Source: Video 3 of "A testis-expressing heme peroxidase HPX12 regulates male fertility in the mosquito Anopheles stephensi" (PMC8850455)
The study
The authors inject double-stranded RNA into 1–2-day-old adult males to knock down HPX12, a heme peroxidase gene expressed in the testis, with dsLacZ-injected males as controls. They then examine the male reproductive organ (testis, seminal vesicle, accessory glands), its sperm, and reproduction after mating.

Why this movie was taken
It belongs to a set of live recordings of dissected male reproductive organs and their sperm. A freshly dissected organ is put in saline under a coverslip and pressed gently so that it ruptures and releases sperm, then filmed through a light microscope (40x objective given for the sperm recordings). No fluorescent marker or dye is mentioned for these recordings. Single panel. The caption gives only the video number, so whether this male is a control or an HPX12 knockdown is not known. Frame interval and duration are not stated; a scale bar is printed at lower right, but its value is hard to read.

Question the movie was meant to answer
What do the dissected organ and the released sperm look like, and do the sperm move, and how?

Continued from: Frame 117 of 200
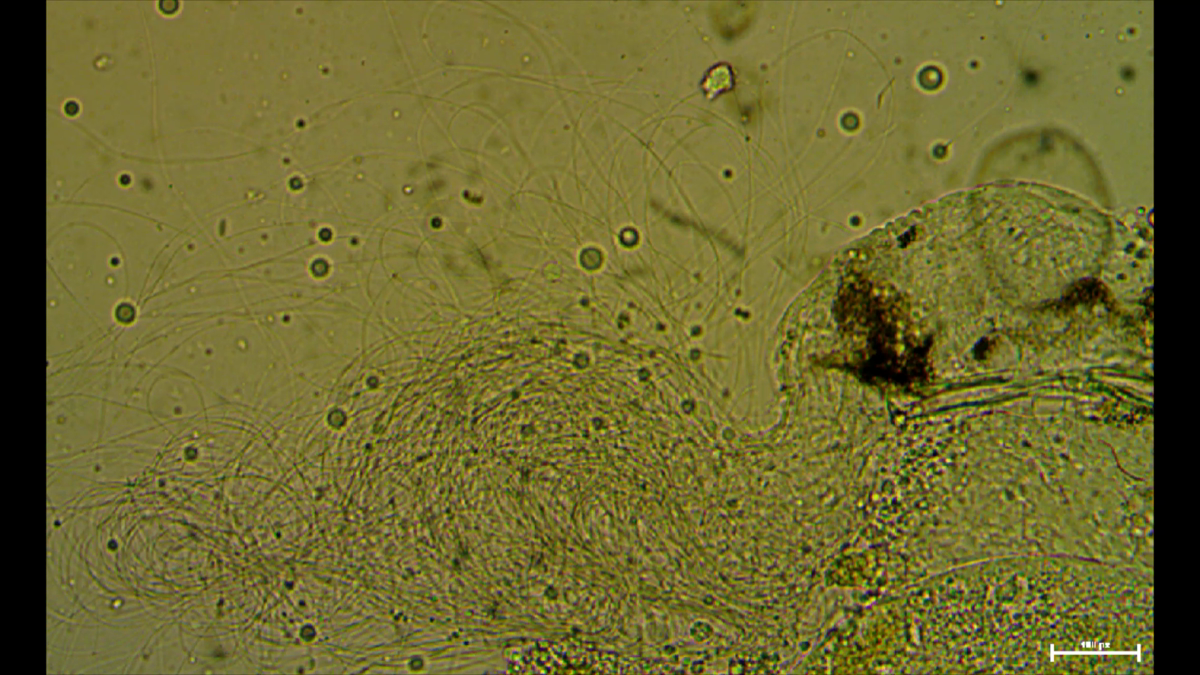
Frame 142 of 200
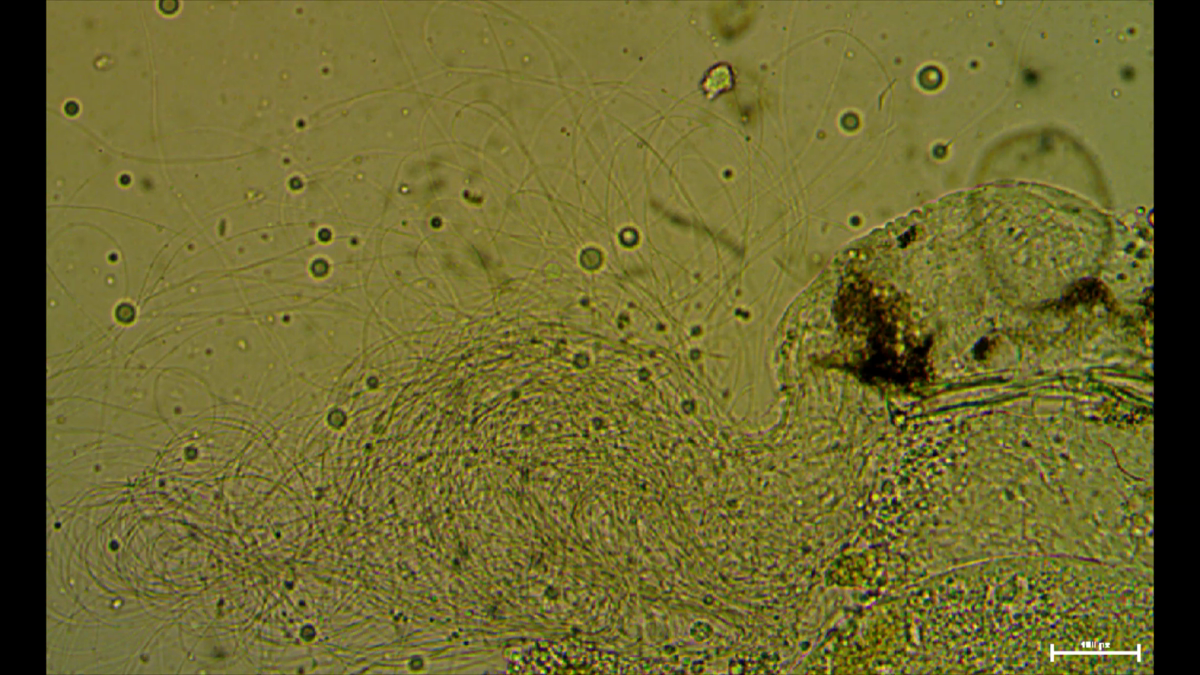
The looped sperm beside the outer whorl is still beating, and its loop now changes overall size as well. Its far limb bows outward, so the loop widens, and late in the interval that limb starts back in. Small loose droplets around the far end of the mass, which the earlier surge carried, now barely move, so this slow reshaping and the faster beat on top of it come from the sperm or from whatever holds its ends. In *Culex*, sperm flagella combine a short, small wave with a long, large one (PMC9934393); whether this is the same behaviour is a guess.

A few long threads in the open saline also take up different paths: an arched loop near the edge of the preparation gives way to a flatter, more extended thread, and a long strand farther out changes its curve. Slow bending would do this without moving droplets, though tilting of passive threads could look similar. Inside the main whorl, the flagella keep their nested arcs and nearly all trapped droplets hold their places; one at the mass's edge by the notch drops from view. No sperm swims away.

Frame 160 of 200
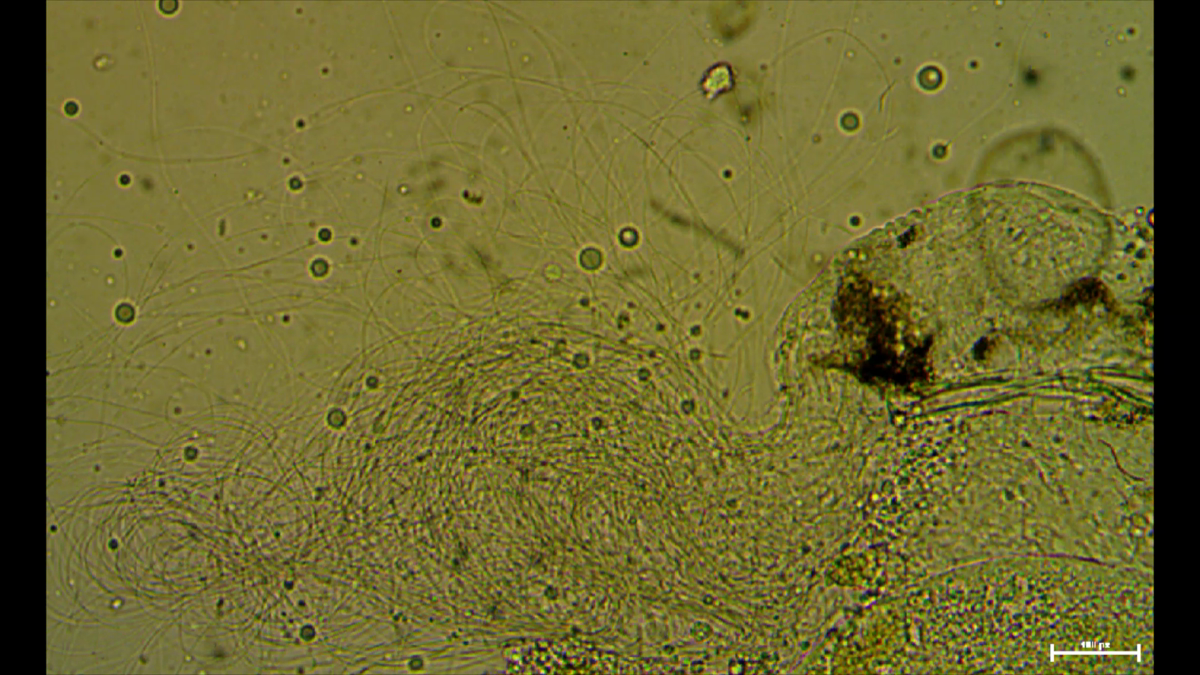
The looped sperm beside the outer whorl is being drawn in, and it beats faster as this happens. While focus is still steady, the loop narrows by roughly a quarter and its apex sinks toward the whorl, as its limbs swing about once every six frames instead of every fifteen. The droplet inside it and the neighbouring threads stay put, so the sperm itself is moving along or being pulled into the mass. It may be sliding along its own length under its beat, or a neighbour may be reeling it in; the ends are hidden, so the movie cannot say which. A shorter free stretch of tail could also be why the beat quickens.

Beyond the far end of the mass, small loose droplets creep only short distances while larger ones stay put, so flow is weak. In the main whorl, the nested arcs of flagella and the droplets among them hold their places, and sustained, coordinated beating is not visible there. A fine dark thread over the organ seems to bend slightly at one end, but it may not be a sperm, and tilting could look the same.

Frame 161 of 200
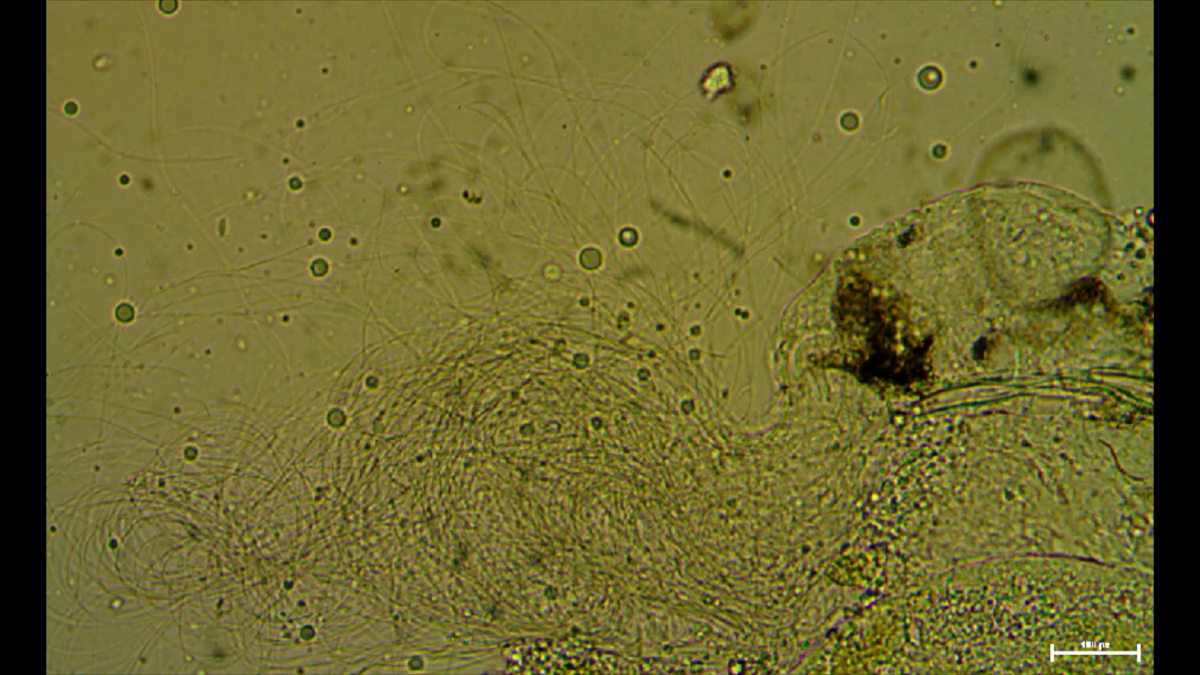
The released sperm make no movement here that can be separated from a focus change. Droplets in the saline and among the flagella lose their bright centres together while keeping their places, and both whorls hold their nested arcs, so nothing suggests outflow, spreading or swimming in this single-frame step. This is too short to show a beat.

The shrunken loop beside the outer whorl loses contrast in one limb while the other can still be seen. The short kinked thread in the saline above the organ fades almost completely in the same step, as do several loose strands. A dynein-driven bend would change a tail's path, but fading with the focal plane needs no motion, so none of these losses counts as beating or retreat.

Inside the organ, the dark wavy thread keeps its shape, and the granules and pigment stay in place, so there is no contraction or further spill. The gland-like compartment's wall is still intact.

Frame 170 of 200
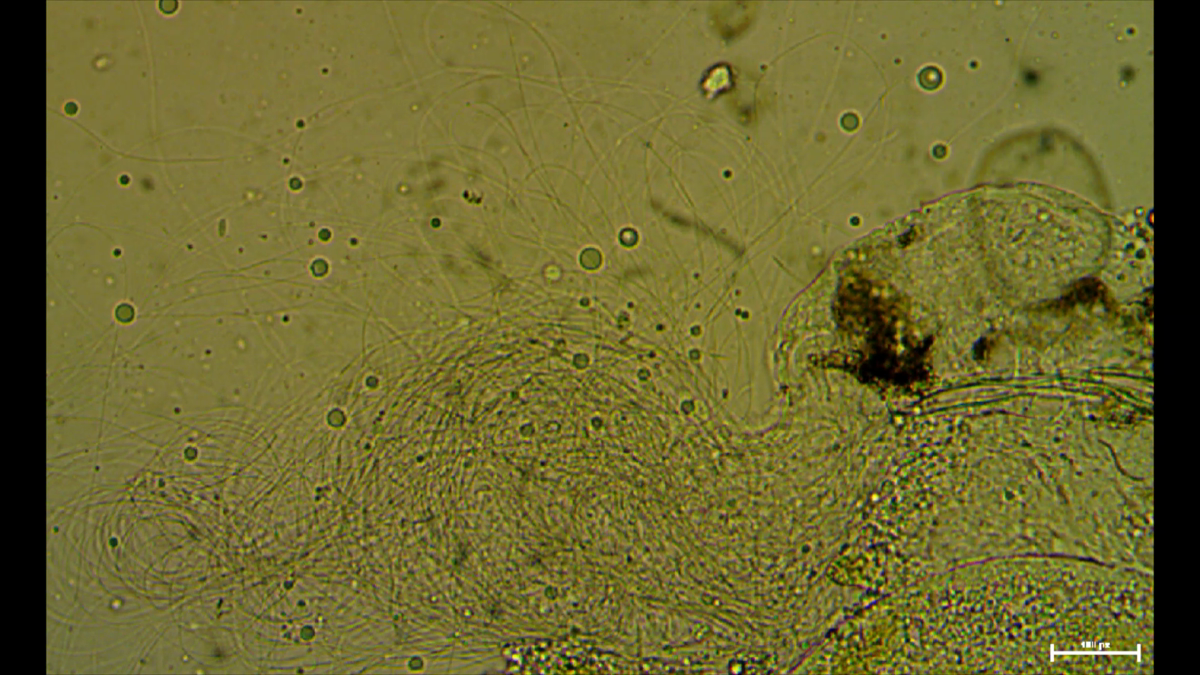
The loop beside the outer whorl disappears: it first dwindles to a small arch at the whorl's edge and then can no longer be found. Because its path shortens before it vanishes, this continues its withdrawal into the mass, but the focus also shifts over the same few frames and could have hidden the last of it. The droplet that sat inside the loop remains where it was, so nothing swept the sperm away.

Both whorls still keep their nested arcs, and droplets lodged in the main whorl hold their places. A couple of small droplets around the outer whorl shift by barely more than the frame-to-frame flicker, so little current is left to carry the tails passively. Some loose threads around the outer whorl and in the open saline look clearer or follow slightly different paths; the focus change, shown by weaker bright centres in some droplets, could produce this without bending.

Inside the organ, the granules, pigment and parallel lines stay put, and the wavy dark thread shows no sustained bending. The tissue therefore shows no contraction that would push out more sperm.

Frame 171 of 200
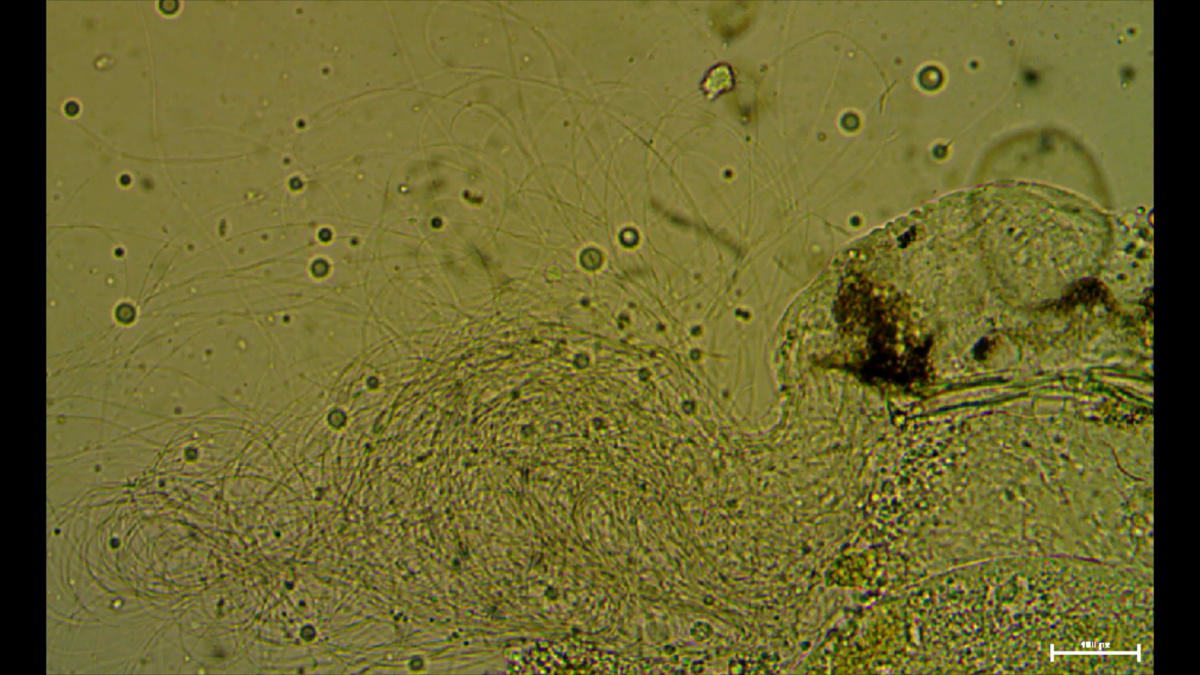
The focus returns close to the plane used while the looped sperm was beating, yet the loop does not reappear beside the outer whorl. Its enclosed droplet and its neighbouring threads are back in sharp view, so the flagellum has very probably withdrawn into the mass rather than merely gone out of focus. No other sperm shows movement in this single-frame step: droplets in the saline and among the flagella change contrast but essentially keep their places, and both whorls keep their outlines. Threads in the outer whorl and looping through the saline become clearer while others fade. These tails therefore probably lie at several depths, and their altered crossings are not evidence of bending.

Inside the organ, the pigment's pointed extension blurs and the parallel lines change sharpness without shifting. The dark wavy thread looks thinner but keeps its S-shaped course, so it has not visibly bent. The gland-like compartment's wall fades in part while its granules stay contained, with no sign of rupture, contraction or further spill.

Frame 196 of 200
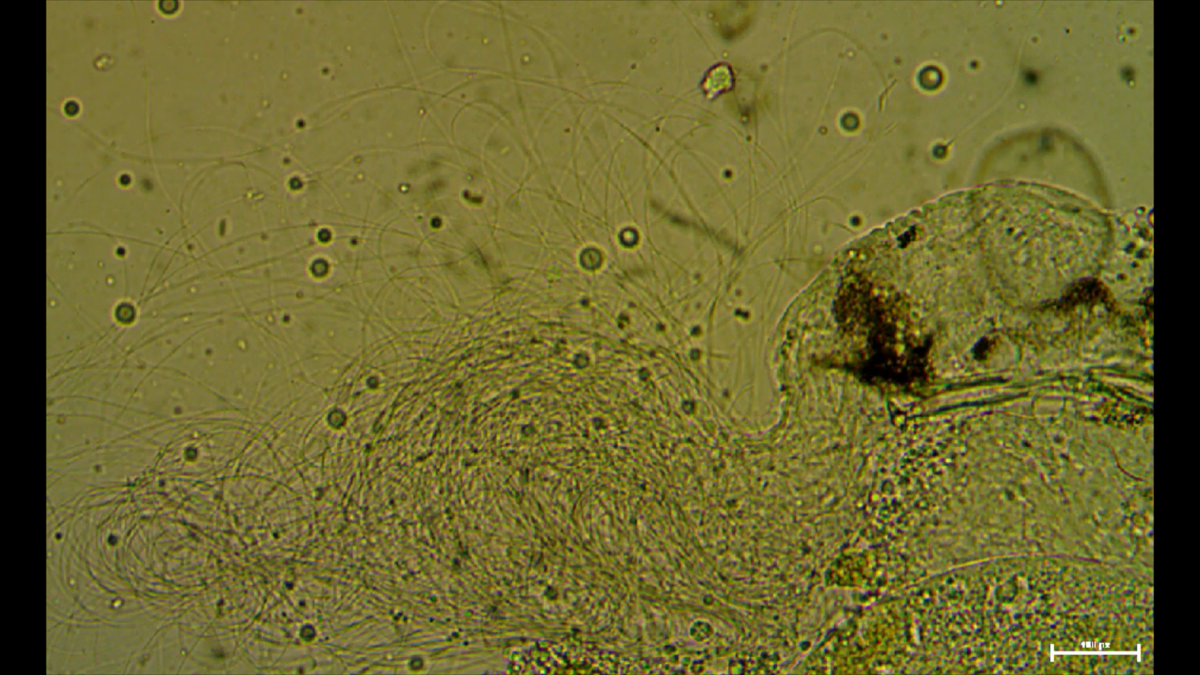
A few loose tails are still changing position, now mainly beside the organ's notch, but the released sperm gain no ground. With focus nearly steady, a dark thread comes into view between the notch and the main whorl and sweeps sideways toward the whorl over about fifteen frames, while the droplets beside it and the organ wall stay fixed. A curved thread above the organ's edge also becomes distinct. The sweep fits slow bending or sliding of a sperm that still spans the tear, probably dynein-driven, though tension from the tangle could move it too. A slight focus change contributes, since some strands sharpen while pale droplets fade, and no wave can be followed along this tail.

A few small droplets around the outer whorl creep only slightly and in different directions, so little current remains. Both whorls keep their nested arcs, and the tear releases nothing more. Inside the organ, granules, pigment and parallel lines stay put, showing no contraction. Elongated, releasable sperm are clear, but vigorous, progressive motility is not seen; this cannot be tied to HPX12 without knowing the treatment.

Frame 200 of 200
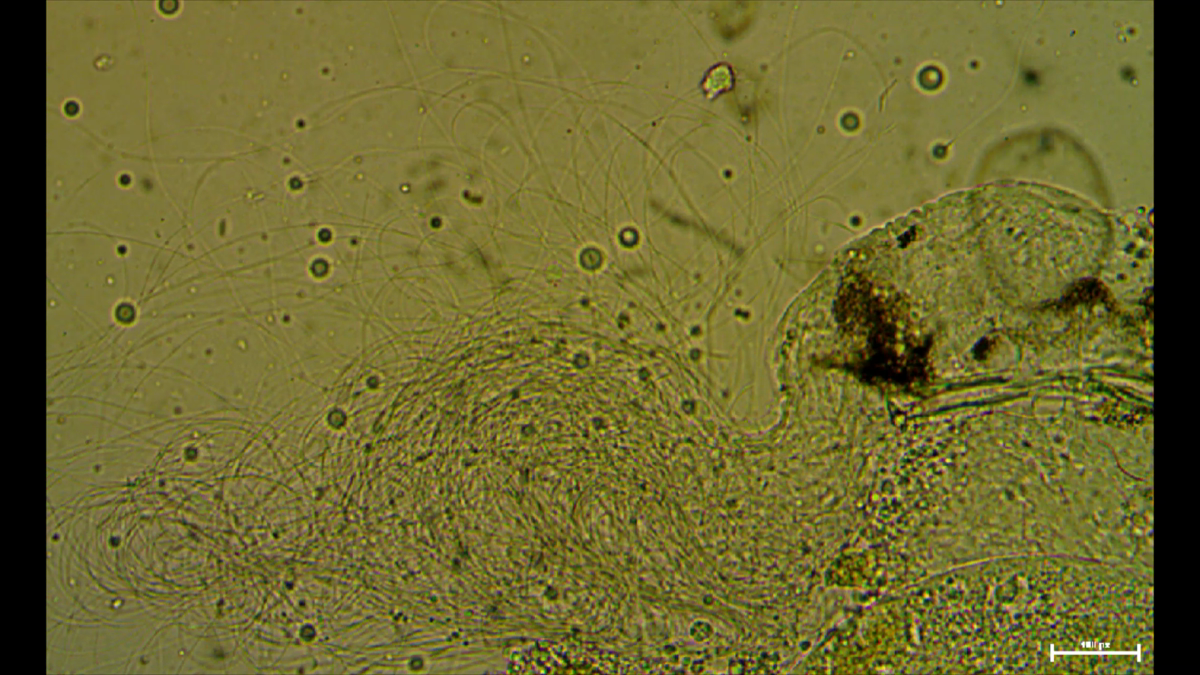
The released sperm end the recording with no clear beat or progress in these last few frames, which are too few to show a slow one. Both whorls keep their nested arcs and the droplets among the flagella hold their places. The thread that swept from the notch toward the main whorl is almost at rest, shifting at most slightly, and its neighbours keep their paths. At the outer whorl, one small droplet edges outward while another moves slightly inward, so any remaining flow is weak and uneven.

The organ wall, pigment and granules also stay put, with no contraction or further spill. This male made long flagellated sperm that could be released, and at least one of them beat in place with bends running along its tail, so its motor and energy supply worked. None swam away, and most tails stayed still or moved slowly. Entanglement, a lack of activating signals in plain saline, or weakened axonemes or energy supply could each explain that. With the treatment unknown, the movie cannot separate these or implicate HPX12.

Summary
Male *Anopheles* germ cells develop in cysts and become long, thread-like sperm, whose flagella bend when dynein slides the axoneme's microtubules. By frame 1 the pressed organ had already torn and released a dense sperm mass; no further spill followed. Frames 1–3 show only the specimen shifting as a unit. Refocusing through about frame 42 showed flagella side by side in at least two adjoining whorls, with threads looping into the saline at several depths.

One looped sperm beside the outer whorl reshaped from about frame 5. In steady focus (frames 45–135) it beat in place about once every 15 frames, with bends travelling along the tail while droplets beside it stayed fixed. Over frames 136–158 it beat about once every 6 frames as the loop narrowed; by frame 165 it was gone, and it did not reappear when focus returned at frame 171. Other loose threads swung slowly, and one swept across beside the notch after about frame 183. A brief surge at frames 100–104 moved small loose droplets. The whorls remained, no sperm swam free, and the organ did not contract. The frame interval is unknown and the scale bar appears to read 100 px, so no real times or lengths can be given.

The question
The movie answers the question in part. The torn organ and its sperm are clear: long, flexible threads in coiled bundles, with a granular, probably accessory gland compartment still walled off beside them (frames 32 and 92). Sperm do move: at least one flagellum beats rhythmically in place, and several others bend or shift slowly, where flow, tilting or pulling by neighbours may contribute. Vigorous progressive swimming is not seen, and the main whorl matches closely between frames 92 and 200. How many sperm are active cannot be judged in the tangle. Treatment is unknown, so nothing here can be attributed to HPX12.

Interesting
First, one sperm beats while most neighbours look still. *Culex* sperm are described as usually quiescent until a signal activates them (PMC9934393), so most of these may be waiting for a signal, perhaps from gland secretion still held in the intact compartment. Confidence is low, since damage or entanglement would look the same. Adding gland extract to released sperm and filming at high, known frame rates, with a viability stain, would test it.

Second, the beating loop sped up as it was drawn into the mass. It may slide along its own length, or a neighbour may pull it; its ends are hidden. Sparsely labelled sperm, followed from head to tail, would separate these.

Third, neighbouring flagella share curves within separate whorls. These could preserve packing from a cyst or a sperm store, or form as bundles coil during escape. DNA and tubulin staining of intact organs, then filming the rupture itself, would separate these.

Fourth, dark pigment sits in the organ, probably in its sheath, and could be normal pigment or melanin from damage. Comparing uninjected, dsLacZ and HPX12-knockdown males, with sections and melanin staining, would show whether it is normal, injection-related or linked to HPX12.

